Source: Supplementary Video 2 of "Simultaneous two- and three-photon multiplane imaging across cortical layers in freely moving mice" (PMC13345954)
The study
The authors build a 2.5 g head-mounted microscope fed by five optical fibers (four for two-photon, one for three-photon excitation), each focusing at a different depth, and use it on wild-type C57Bl/6 mice that move freely.

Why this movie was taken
It summarises one imaging session in primary visual cortex (V1). Neurons carry the virally delivered calcium sensor jGCaMP7f (green, brighter when calcium rises). Top row: the five planes, superficial to deep, left to right, labelled Layer 2, 2/3, 2/3, 3 and 5. Lower left: the planes stacked by depth, P1 to P5. Lower center: camera view of the mouse in the open arena. Lower right: example fluorescence traces, coloured to match the plane outlines; the red vertical line probably marks the current time. Red and magenta outlines swap places between the top row and the stack. Trace scale bars: 200 ΔF/F0 and 50 s. Playback is about 10× real speed; there is no clock and no scale bar on the images.

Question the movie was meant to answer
What do the images and the fluorescence of neurons at different depths do while the mouse is free to move?

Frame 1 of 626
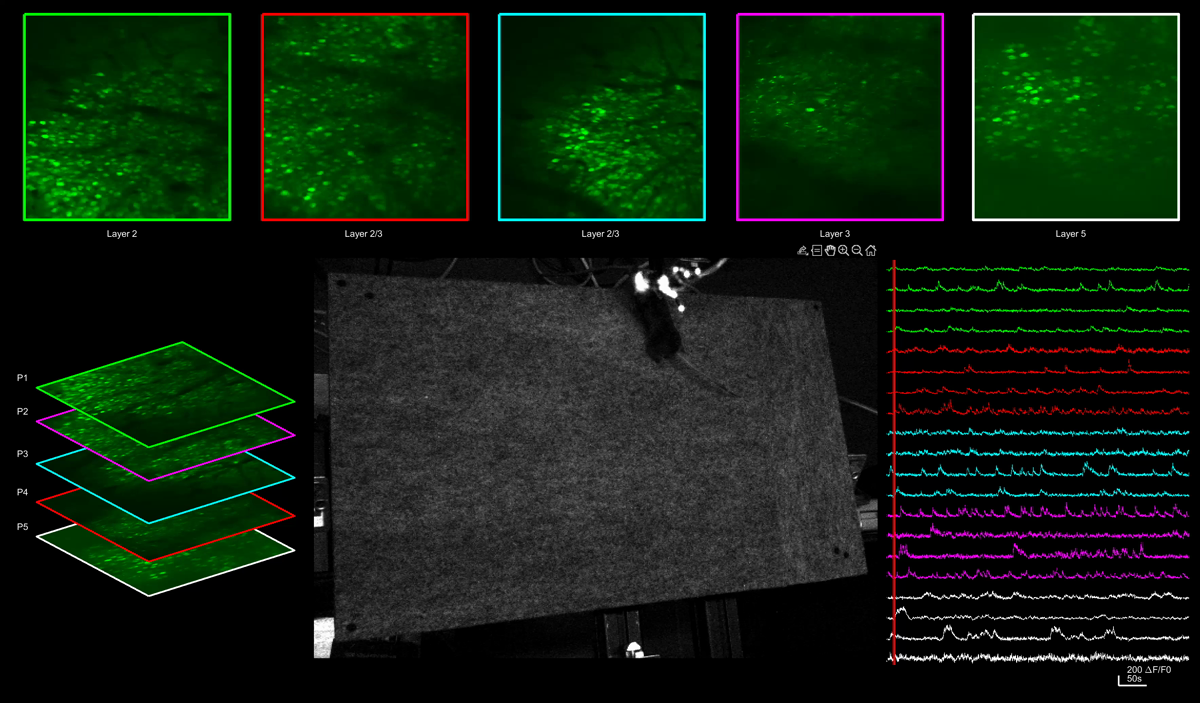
The visual cortex of an awake mouse is being read at five depths while the animal decides where to go and look. Neurons in layers 2 and 3 mainly combine visual input with signals from other cortical areas, whereas layer 5 neurons also send output to subcortical targets. When a neuron spikes, calcium enters through voltage-gated channels, binds jGCaMP7f and brightens the cell, so each transient is a slowed, smoothed report of firing. In head-fixed mice, running and arousal alter V1 activity; this experiment tests whether cells across layers can be followed during free movement.

At the start, the mouse stands at the arena's edge with its head and headpiece at the border, perhaps exploring it. Labelled somata are dense in the layer 2 and 2/3 planes, dimmer in layer 3 and clustered in layer 5. Dark branching gaps are probably blood vessels and their shadows; other empty areas may reflect patchy viral expression or uneven illumination. One frame cannot separate a firing cell from one rich in sensor. The traces, already drawn for the session, show neurons with separate transients, including a layer 5 cell that rises just after the cursor, alongside quieter cells.

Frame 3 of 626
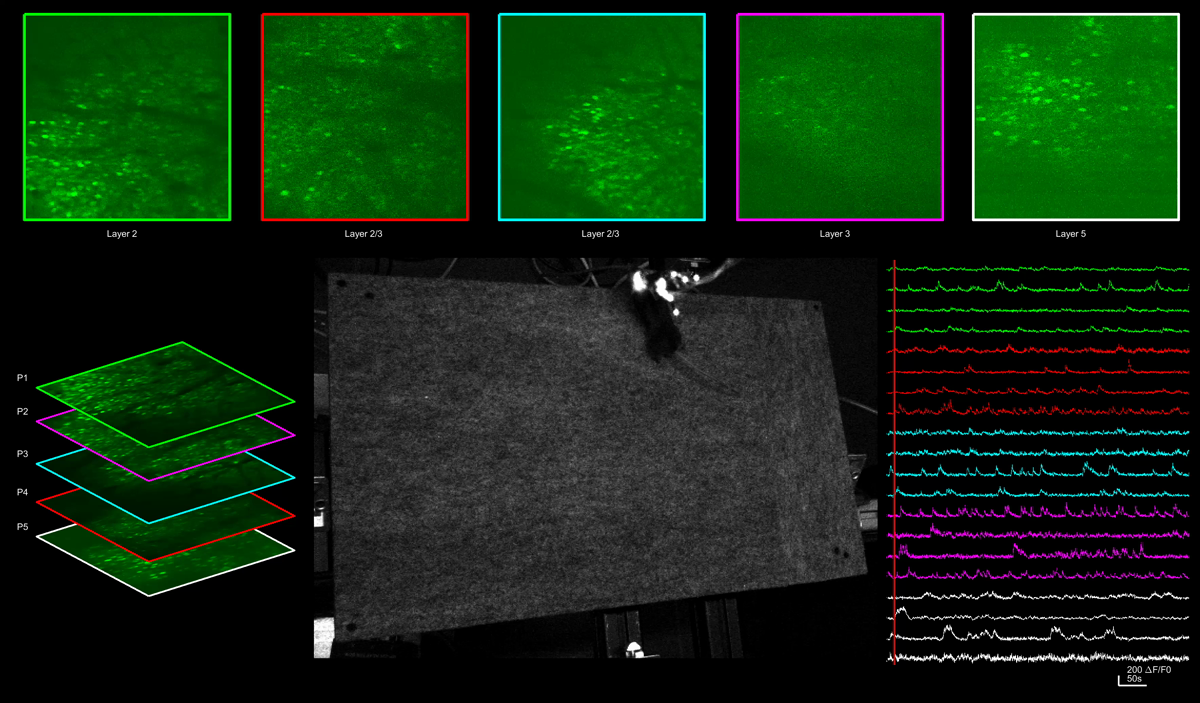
The cortex shows no clear change in firing over this short step, as the mouse keeps its head at the arena edge and its body in nearly the same posture. Neurons in all five planes lose contrast together, and even cell-free tissue turns brighter and grainier. Calcium entry would brighten individual somata, so this probably marks a switch from an averaged image to single, rescaled frames.

That would revise the opening view: bright cells there probably combined sensor level with activity averaged over time, and the stack, which looks unchanged, may be a fixed reference. Layer 3 suffers most. Its standout soma no longer rises above the background, but that cannot be read as the cell falling silent. Layer 5 somata remain distinct in the same general cluster, so these deep cells can still be resolved without averaging.

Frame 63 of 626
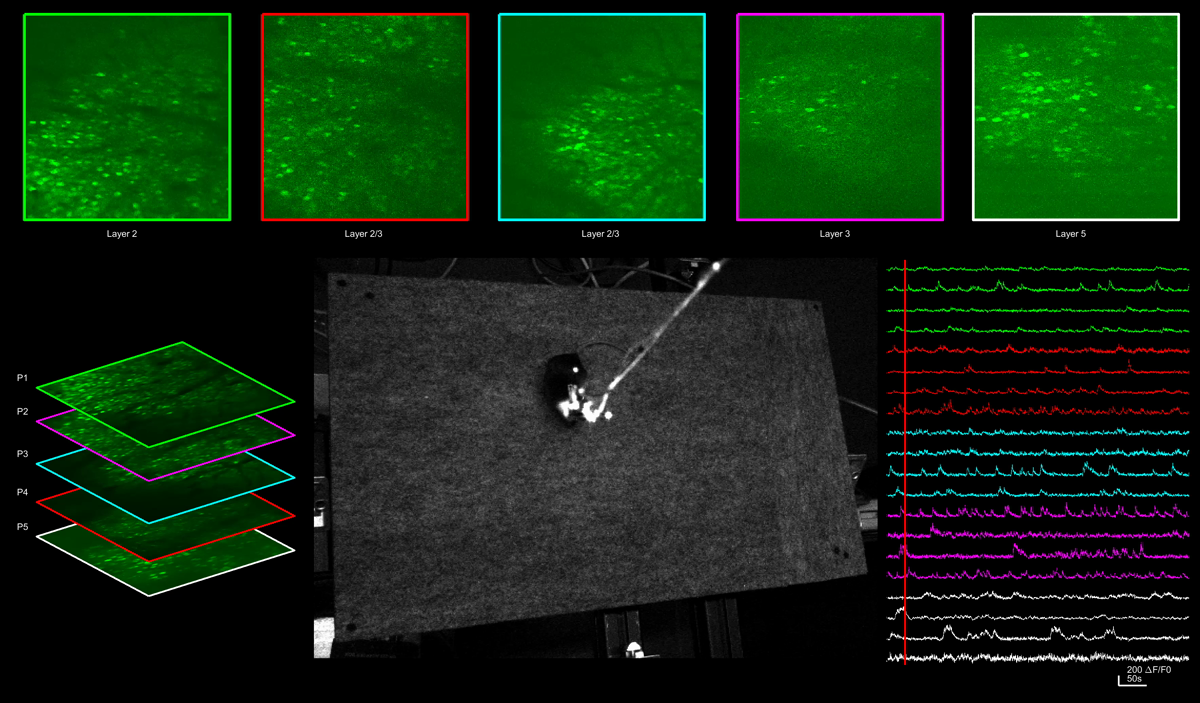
One layer 3 neuron switches on strongly as the mouse changes from edge visiting to turning inward. The mouse keeps its head over the edge for about half of this roughly 20 s, pulls back, turns partway and back, then faces into the arena. In the last 2 to 3 s a large layer 3 soma that had been lost in background brightens several-fold, while the somata around it keep their places and sharpness. Calcium entry from spiking would produce such a one-cell change; an axial shift of the brain should have changed the neighbours too. Lost averaging was therefore not the only reason this cell was invisible at the start.

Other cells act on their own schedules. A second layer 3 soma brightens while the mouse is still turning back and forth and is already fading, a third stays elevated, and a layer 2 cell has risen and fallen during the edge visit. Each follows one of the example traces, once the cursor is allowed to run about 2 s ahead of the images. The large layer 5 transient is still high. Self-generated visual motion, arousal and head rotation, which modulate V1 in other work, could all contribute; one turn cannot separate them.

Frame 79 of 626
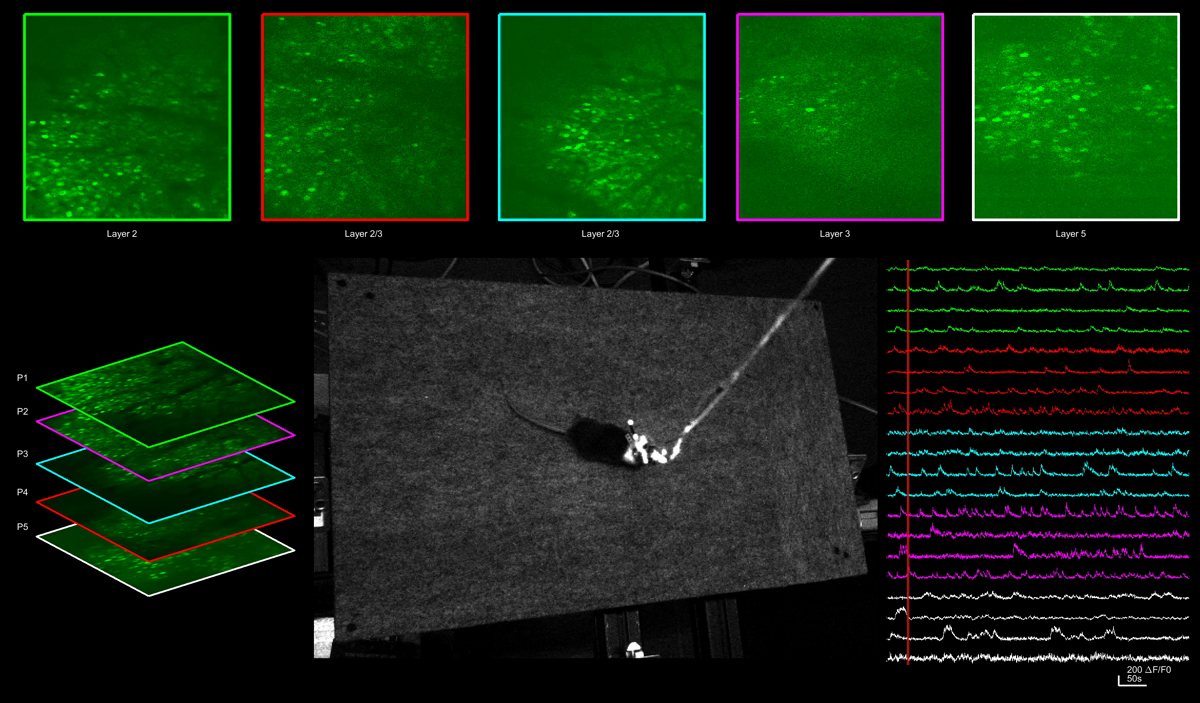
The mouse reorients and then moves off toward the middle of the arena, while activity in V1 stays sparse rather than rising across all depths. Over roughly 5 s it swings its head first one way, then about a quarter turn back the other way, and its body straightens and follows. Such turns sweep the scene across the retina and bring vestibular signals, which are known to reach mouse V1 [PMC12541342], yet no plane brightens as a whole.

Layer 3 cells part company. The soma that brightened before the turn has largely faded, as its trace does, which fits spiking that dropped and calcium that was cleared. The large soma that switched on just before stays bright, and a third is still elevated. The large layer 5 transient is only now starting to fall, because the cursor leads the images by 2 to 3 s. jGCaMP7f decays within about a second after activity ends [PMC10060165], so an elevation this long suggests sustained or repeated spiking. Soma clusters hold their places through the head swing, so tissue displacement within each plane is small or well corrected.

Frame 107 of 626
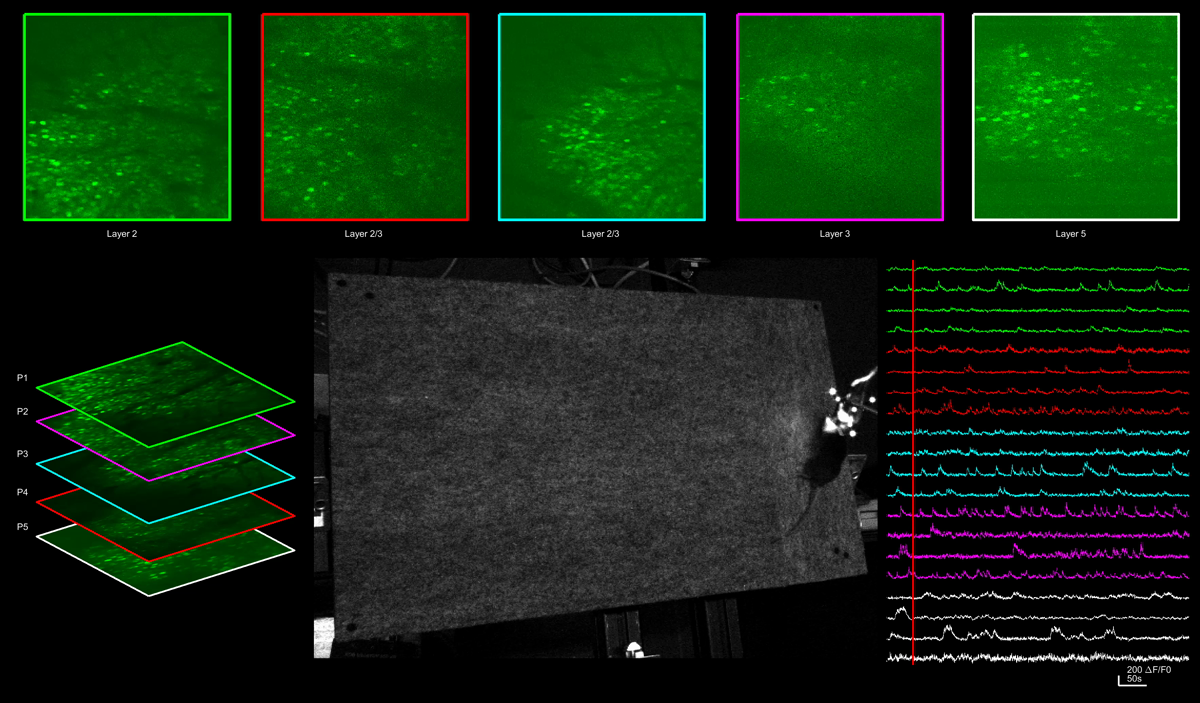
A layer 3 neuron fires as the mouse reaches the far border. Over roughly 9 s the mouse walks across the open board, turns toward a corner, then doubles back and follows the edge the other way. A layer 3 soma brightens about fourfold around the arrival at the border and is still elevated at the end, and a small transient in a layer 2 cell falls at about the same time. The pairing could reflect the approaching edge, the turn or chance. Edge-following is typical exploratory behavior in mice, and the reversal should sharply change optic flow and head-direction input, yet V1 neurons show no coordinated rise at any depth.

The layer 5 cell with the large transient has returned to baseline. Layer 3's largest soma stays bright throughout, and the layer 5 group looks much the same. In layer 2 many somata are fainter while vessel-like gaps stand out more. Falling spiking would dim cells but not sharpen the gaps, so a slight focus shift is probably part of it. Soma clusters still stay in view through a far larger body turn than before.

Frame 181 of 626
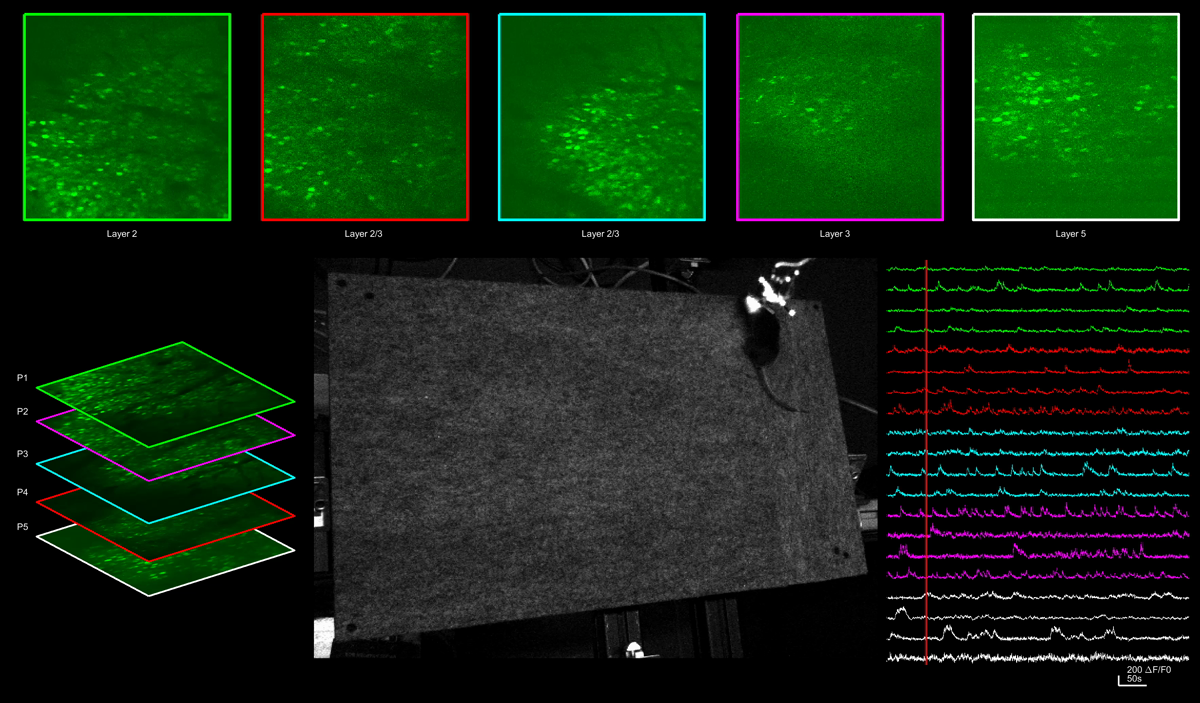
Firing builds in layer 2 and the deeper layer 2/3 plane, and in at least one layer 5 cell, by the time the mouse settles at an edge. Over about 25 s it follows the border to the corner, turns inward, then swings back and puts its head over the adjoining edge, where it stays nearly still for the last few seconds. Somata in these two superficial planes gain close to a fifth in mean contrast, with a minority of cells contributing most. Stillness therefore does not silence the superficial cells; the view over the edge or heightened attention could drive them, but neither is measured here.

A layer 5 soma has brightened gradually since the mouse swung back to the edge and is now well up, in step with one of the example traces, so this is probably renewed spiking rather than a coincidence of the cursor. One layer 3 cell gives a brief transient during the edge visit, while layer 3's largest soma stays about as bright as before. Vessel-like gaps are less prominent, so a return of focus may add to the superficial gain. Soma clusters keep their places through the corner turn, so the same populations remain trackable.

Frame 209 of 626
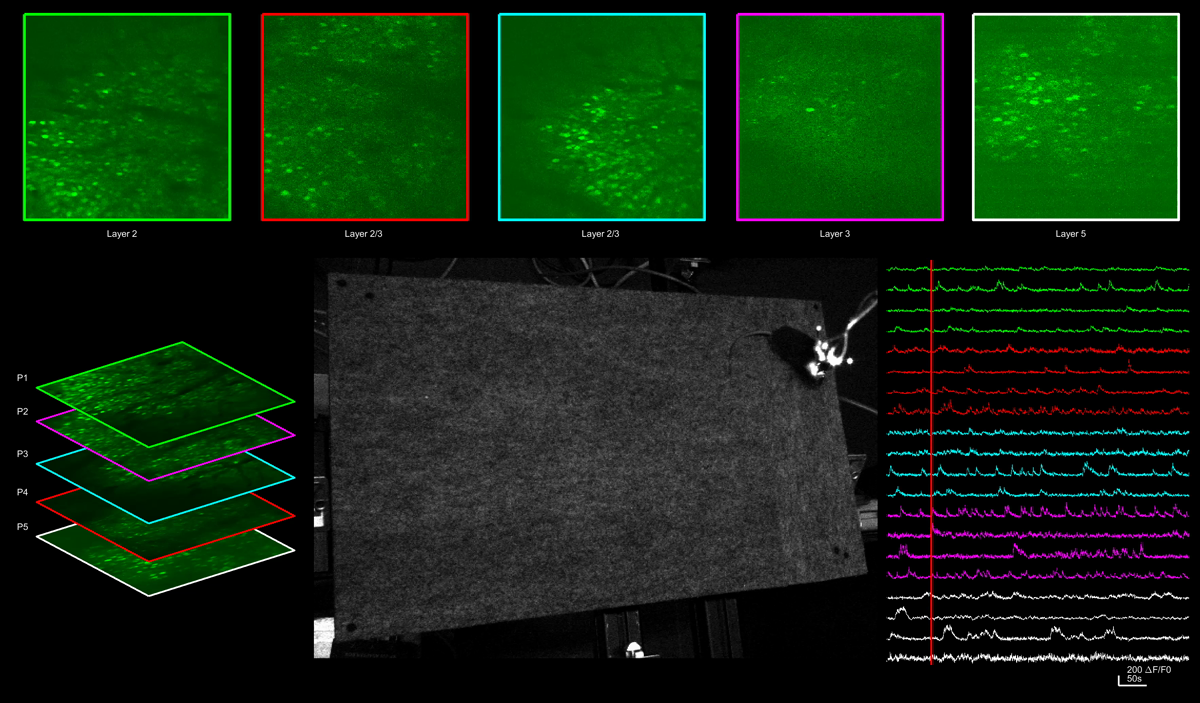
A brief burst of activity runs through layer 2 and both layer 2/3 planes as the mouse ends its stillness and rounds the corner, and it is over by the end of this roughly 9 s. The mouse moves along the first edge, leans out near the corner, turns, then holds its head over the adjoining border. During the move more than a tenth of the superficial cells are well above their usual level, against about one in twenty at most other times. The typical cell hardly changes, so this is a subset firing close together rather than a whole layer brightening. Renewed locomotion, arousal or new optic flow could recruit them; in other work locomotion increases visual responses of mouse V1 pyramidal neurons [PMC5030095].

The layer 5 cell that began rising at the first edge peaks during the same move. Layer 3's largest soma simply stays bright throughout, so it marks neither the edge nor the turn. The cursor touches the start of a sharp rise in a layer 3 example, but it now runs about 4 s ahead of the images, so that event has not yet happened on screen. By the end layer 2 and the shallower layer 2/3 plane have dimmed again. The main soma clusters remain trackable through the turn.

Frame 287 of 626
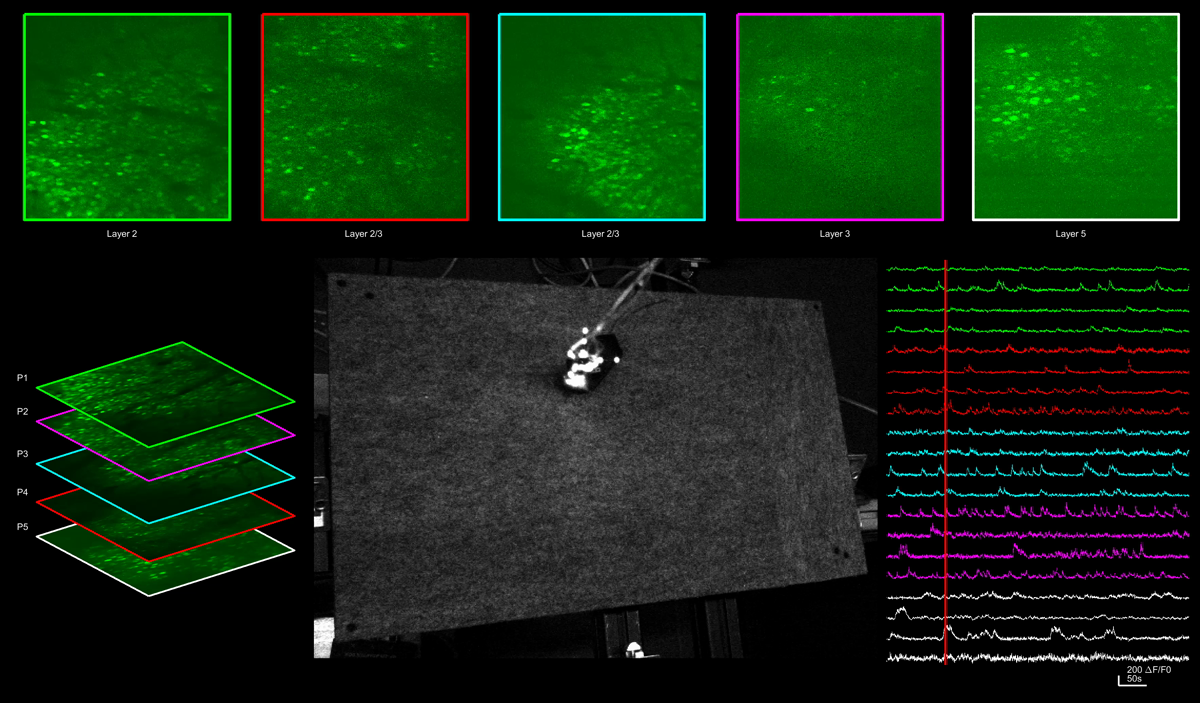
Cells in different layers fire one after another, rather than together, while the mouse leaves the edge and makes a short loop. Over roughly 26 s it leaves the border, crosses inward, heads for the neighbouring side, puts its head over it, then reverses into the arena. A layer 3 soma flashes as the mouse moves inward, a layer 2 cell gives a large transient as it turns toward the neighbouring side, and a deeper layer 2/3 cell follows during the edge visit. Staggered timing argues against one shared trigger.

The reversal itself brings a different kind of change. Within about 2 s the layer 5 plane brightens slightly as a whole, including tissue without cells, which points to a small optical shift rather than spiking. The cursor is on a large layer 5 transient, but it runs about 5 to 6 s ahead of the images here, and the soma that follows this trace is still near its resting level. Whether the turn is linked to that cell's firing cannot be judged yet.

Layer 3's largest soma is slightly dimmer but still clear, and the same clusters stay identifiable despite two large turns.

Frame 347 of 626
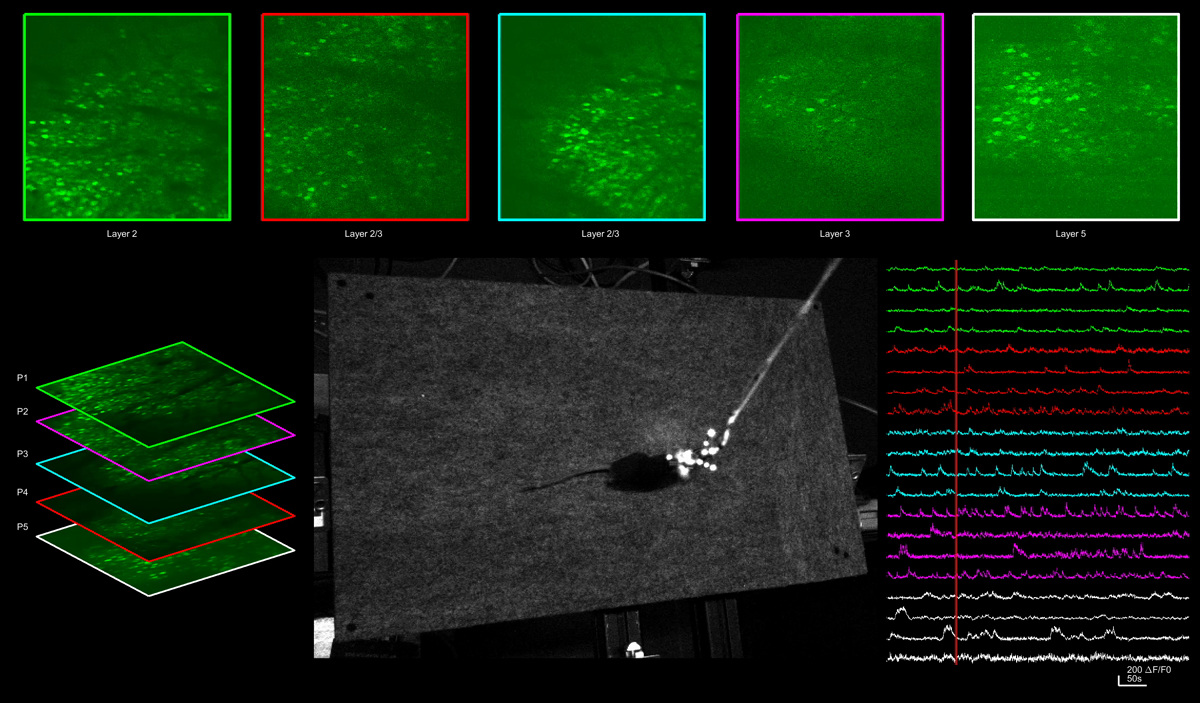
V1 goes through a broad rise in activity, with cells in all five planes gaining while the mouse returns to the edge and then sets off across the arena. The layer 5 cell with the large transient brightens about fourfold within roughly 3 to 4 s of the reversal, as the mouse goes back to the border and leans its head over it. It stays high through that near-still edge visit and has lost only about a third by the end. So locomotion did not start this surge, and the surge is not yet over.

Over these roughly 20 s mean soma contrast runs 12 to 19% above its level before the reversal, and about two thirds of cells are brighter. Layer 2 peaks last, as the mouse peels away, curls through a tight turn and heads inward with its body stretched out; one layer 2 cell roughly triples. Cells do not rise equally, so real firing is probably part of it, and arousal or the changing view could be shared drives. A small optical shift at the reversal could also lift many cells slightly, so the size of the rise should not be taken as spiking alone. The clusters keep their places through the fast turn.

